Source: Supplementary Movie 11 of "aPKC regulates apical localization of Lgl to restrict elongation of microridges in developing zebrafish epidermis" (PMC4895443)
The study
The authors examine microridges, actin-based protrusions on the apical surface of the periderm, the outermost epidermal layer of zebrafish embryos. They test what the polarity regulators aPKC and Lgl, and non-muscle myosin II, do in their development.

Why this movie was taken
It is a higher-time-resolution recording of an apkc morphant (aPKC lambda knocked down with an antisense morpholino) at about 21 hours post fertilization, made alongside a wild-type movie. The embryo is alive and anaesthetised. Peridermal cells in clones express LifeActRFP, which labels F-actin, shown here in greyscale (brighter means more label). Single panel, confocal, 2 frames per minute, so 100 frames would cover about 50 min. No clock or scale bar is visible in the first and last frames. The yellow box marks the area enlarged in a companion movie. Arrows added by the authors may appear in some frames.

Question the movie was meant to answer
How do the apical actin structures of individual peridermal cells behave over minutes when aPKC is reduced?

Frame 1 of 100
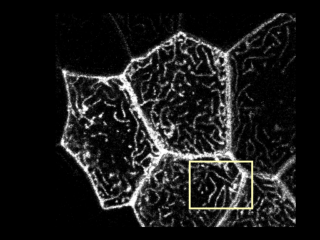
The periderm is the embryo's outer epithelial sheet, made of flat polygonal cells sealed together at junctions. LifeActRFP marks F-actin in the thick bands along their borders and in the microridges, narrow folds of apical membrane held up by actin. Brightness differs between neighbours probably because clonal cells carry different amounts of reporter, so a dim cell need not have less actin.

In other work, microridges arise from small actin pegs that join into ridges, supported by branched actin and influenced by myosin II contraction of the apical cortex; mature ridges are thought to help hold mucus. aPKC, a kinase of the apical domain, normally phosphorylates Lgl and keeps it off the apical cortex. Knocking aPKC down therefore asks whether this polarity balance limits ridge growth.

At the start, these cells already have many elongated ridges mixed with short rods and puncta. The central cell is covered by curved, occasionally branched ridges, while the left cell has mostly puncta in its middle and longer ridges near its borders. The boxed cell carries several long, smooth ridges near its junction. The puncta could be precursors or fragments; one frame cannot tell. Nor can it show that aPKC loss lengthened the ridges, which needs the wild-type movie.

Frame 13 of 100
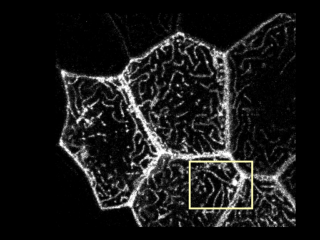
The periderm cells are rearranging their ridges locally while the overall pattern and cell outlines hold for about 6 minutes. In the left cell, the long ridge beside the border with the central cell becomes linked to a neighbouring short segment, making a forked, partly closed loop that is visible by about frame 7 and persists. This looks like end-to-side joining, probably by actin assembly bridging a gap.

Ridges are also lost or reshaped: the bright curled cluster in the lower part of the central cell loosens and largely disappears. Nearby, a C-shaped ridge present from the start gains contact with a faint side arm by about frame 11, making a bracket-shaped ridge. In the boxed cell, two long ridges keep meeting at one end in a narrow hairpin, and F-actin gathers into a bright spot beside the junction.

The hooked ridge and several puncta in the left cell remain recognisable, so puncta are not all about to fuse. Joining and loss therefore coexist, and this interval shows no clear net lengthening. Cortical contraction could move ridges together, but myosin is not labelled.

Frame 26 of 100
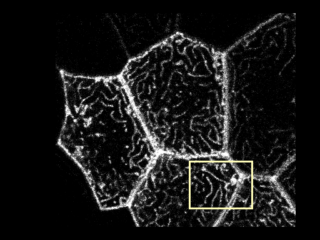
The boxed cell keeps one long ridge while remodelling its junction-side end. From frame 13 to about frame 19 the ridge runs toward the bright F-actin spot. Around frames 22-24, where the authors' arrow points, its tip meets short actin segments beside the spot, and by frame 26 it appears continuous with a branch curving along the junction, as the spot dims and breaks into smaller pieces. This suggests the ridge grew by joining neighbouring actin rather than by tip extension alone. The spot may have supplied filaments, but it could also have been dismantled independently.

Joining occurs elsewhere too: near the left cell's upper border, separate segments now form a longer wavy ridge. The same cell's forked loop, however, has opened into separate winding ridges, so such connections are reversible. In the central cell the bracket-shaped ridge persists while central puncta fade, without evidence that they were incorporated into ridges. Long ridges thus outlast many puncta over these 6-7 minutes, but whether reduced aPKC stabilises them needs the wild-type comparison.

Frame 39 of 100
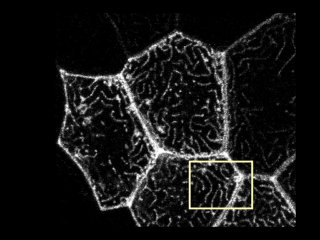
The boxed cell resolves its junction-side F-actin spot while keeping the ridge that had joined beside it. The spot breaks up mostly by about frame 33 and is nearly gone by frame 39, yet the long ridge still bends into the branch along the junction, now as one of several nested, roughly parallel ridges. The spot is therefore not needed to maintain the connection, though it may have supplied filaments; parallel spacing could reflect cortical tension or simple crowding.

Elsewhere F-actin condenses. Near the central cell's border with the left cell, a loose ring of short segments closes into a compact clump around frames 30-33 and stays there. Local myosin-driven contraction is one explanation, new actin assembly another. In the left cell, a diffuse patch by the outer border gives way to short curled ridges.

The bracket-shaped, hooked and wavy ridges persist, so long ridges can last well over 6 minutes amid this local turnover. Many central puncta remain unjoined.

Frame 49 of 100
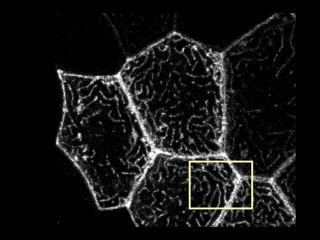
The periderm cells' F-actin clusters are reversible, and they can feed directly into ridges. In the central cell, the compact clump beside the left cell holds until about frame 42, then loosens and sends out arms by frame 44. By frames 46-49 it appears continuous with a neighbouring branched ridge. Unlike the boxed cell's spot, this clump opened into a ridge in place, so its filaments were probably redistributed, with turnover and relaxed contraction both possible. Meanwhile the curled ridge at the central cell's opposite border collapses into a bright patch against the junction.

In the boxed cell, the hairpin seen since the start closes again: its two arms, which had weakened where they meet since about frame 34, become clearly continuous by about frame 46. An existing connection can therefore thin and recover without the ridges moving far. Nearby, a curved ridge around a short rod stays in place beside the border with the central cell. The left cell closes a diamond-shaped loop around frames 44-46, which has opened by frame 49. Some connections thus last minutes and others do not. The bracket's arc and side arm both endure, but now end short of each other.

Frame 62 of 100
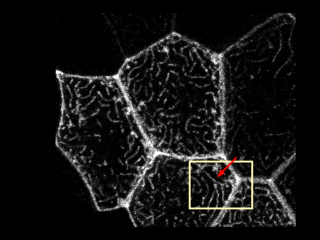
The boxed cell is probably connecting ridges again, at the site the authors' arrow marks from about frame 55. A diagonal ridge that had passed just short of the hairpin's tip now joins it, as the tip thickens at about frames 55-57, and this contact persists to frame 62. The ridges were already close, so a small gap bridged by actin, or a slight cortical shift, could link them without much tip growth.

The central cell shows the opposite outcome. The branched ridge that emerged from its clump separates around frames 55-58, leaving a plain curved ridge while the clump's remnant dims and disperses. The clump was therefore only a temporary hub. Farther along the border with the left cell, U-shaped ridges are lost as compact F-actin spots appear beside the junction around frames 58-62; they may have collapsed into them, but filaments could also have assembled anew. At the central cell's upper vertex, a short curved ridge closes against the junction into a loop by about frames 52-58 and rounds up into a small F-actin ring, which could be a ridge sealing onto the junction or the edge of another cell's apex.

The bracket's arc persists, now at least 30 minutes old, while many central rods and puncta remain separate.

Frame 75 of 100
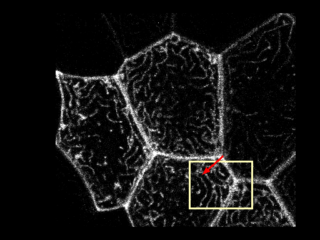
The boxed cell keeps its latest ridge connection and may be making another. The diagonal ridge still runs into the hairpin's tip, so that link has lasted about 10 minutes. At the diagonal's far end, where the authors' arrow points from about frame 72, it and its neighbour converge near a small F-actin patch; a continuous bridge is not clear yet. Deeper in the cell, small nested arcs fade and a compact F-actin spot appears by about frame 70, perhaps through local cortical contraction.

The central cell now loses even a long-lived ridge: the bracket's arc fades from about frame 70 and is fragmentary by frame 75, while the side arm beside it remains. Persistence for about 35 minutes therefore did not make the arc permanent. The F-actin spots beside the left cell disperse as winding ridges reappear there, which again suggests that condensation is reversible. The ring at the upper vertex becomes rounder and persists.

In the left cell, several dense F-actin patches form near the outer border while the hooked ridge endures. Stability thus varies between ridges of one cell, so local turnover or tension probably matters alongside any effect of reduced aPKC.

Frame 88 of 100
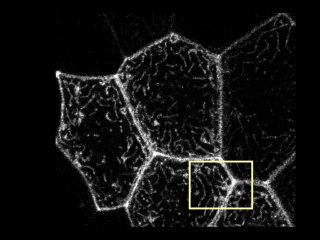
The boxed cell appears to complete the link suspected earlier and keeps the previous one. At the site the authors' arrow marks until frame 77, the diagonal ridge's far end bends into the F-actin patch there: a continuous bridge is visible from about frames 78-79 and lasts to frame 88. The neighbouring curved ridge stays largely separate alongside it. At its other end the diagonal still leads into the hairpin ridges, though a side arm that ran from it toward the junction draws away by about frames 84-88. One ridge can thus gain a connection while losing another. At the nearby cell vertex, the F-actin now extends into short arms pointing into the cell.

The central cell condenses actin again. A small ring and its neighbours near the left-cell border become an irregular patch around frame 79 and a compact bright spot by frame 84, which lasts to frame 88. Near its opposite lower corner, a curled ridge brightens on one side around frame 84 but still encloses a loop at frame 88. Local contraction or new assembly could explain either.

The left cell's hooked ridge endures while its dense patches loosen or change shape, so F-actin keeps turning over around persistent ridges.

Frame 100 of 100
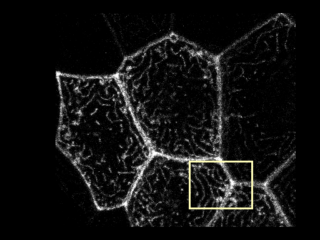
The periderm cells end the recording still exchanging F-actin between clusters and ridges. In the central cell, the compact spot near the left-cell border loosens from about frame 90 and is nearly gone by frame 100, another reversible condensation. At the opposite lower corner, the curled loop shrinks to a small bright spot around frames 94-96, which then disperses, while diagonal ridges beside it become longer and more parallel. They may have taken up some of its actin, but the transfer is not resolved. Near the upper border, arched ridges give way to bright patches from about frame 92 onward, consistent with local contraction or new assembly.

The boxed cell keeps its long ridges and the diagonal's link to the former hairpin. The side arm that had drawn away meets the diagonal again by about frame 92, so a broken connection can be remade within minutes, and F-actin builds up beside the junction. The left cell's hooked ridge survives but is now more angular, with an extended foot.

Over about 50 minutes, these cells therefore maintain long ridges through joining, splitting and local turnover. The wild-type companion recording at the same age shows mostly puncta and short rods, which fits aPKC limiting ridge elongation, but single recordings cannot say whether joining or stability has changed.

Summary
Periderm cells fold their apical membrane into F-actin-rich microridges, which LifeActRFP shows alongside puncta and junctional actin. In these apkc morphant cells, long ridges were present from the start and were continually remodelled for about 50 minutes, while cell outlines changed little. In the boxed cell, a ridge appeared to join actin beside the junction at 11-12.5 min. A diagonal ridge then joined the tip of a hairpin, itself present from the start, at about 27-28 min, and its other end joined an F-actin patch at about 39 min; the hairpin link held to the end. The central cell condensed ridges into a clump by about 16 min, reopened it into a branched ridge at 21.5-24 min, then separated that ridge at 27-28.5 min. The arc of its bracket-shaped ridge lasted about 35 min before fading by 37 min, whereas the left cell's hooked ridge persisted throughout. Actin assembly, turnover and myosin-driven cortical contraction probably combine here, but only F-actin is labelled.

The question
The movie answers this partly. With aPKC reduced, individual cells keep long ridges that join, split and exchange F-actin with short-lived clusters over minutes. Probable joining is best seen in the boxed cell at frames 22-26, 55-57 and 78-79, near the three sites the authors mark. Splitting and loss appear in the central cell at frames 55-58 and 70-75, so connections are not permanent. I saw no clear net lengthening, and mean brightness falls by nearly 40% over the recording, probably bleaching, which makes ridge loss harder to judge. The wild-type companion movie, at the same age and frame rate, shows mostly puncta and short rods from start to end. That contrast fits aPKC restraining elongation, but it is one recording of each. Whether reduced aPKC favours joining, or only makes ridges more stable, requires counting fusions and fissions in both.

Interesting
First, the central cell repeatedly condenses F-actin into compact clumps that release within minutes (about frames 30-44 and 79-100). In other work, actin clusters accompany local ridge rearrangement and myosin II is reported to promote fusion and fission (PMC10238495), although blocking myosin II in zebrafish larvae left ridge length unchanged (PMC4309568). I am fairly sure of the condensations, less of their cause; imaging a myosin II reporter with F-actin, with and without acute myosin inhibition, would test it.

Second, a small F-actin ring forms at the central cell's upper vertex: a short curved ridge closes against the junction by about frames 52-58, and the loop becomes round by frame 75 and persists. It might be a ridge sealing onto the junction, a tricellular specialisation, or the small apex of another cell emerging between periderm cells. The ring is clear, its identity a guess; junction and ionocyte or mucous-cell markers could distinguish these.

Third, the central and left cells keep longer ridges toward their borders and more puncta in their middles. In other work, protrusions appear first at the cell periphery and ridges at the boundary are prominent by 18 hours (PMC6704121), so the middles may simply be younger. Junctions might also supply actin regulators or guide ridges through tension. I am moderately sure of the pattern; measuring ridge length and orientation against border distance over time, then ablating a junction, would test it.

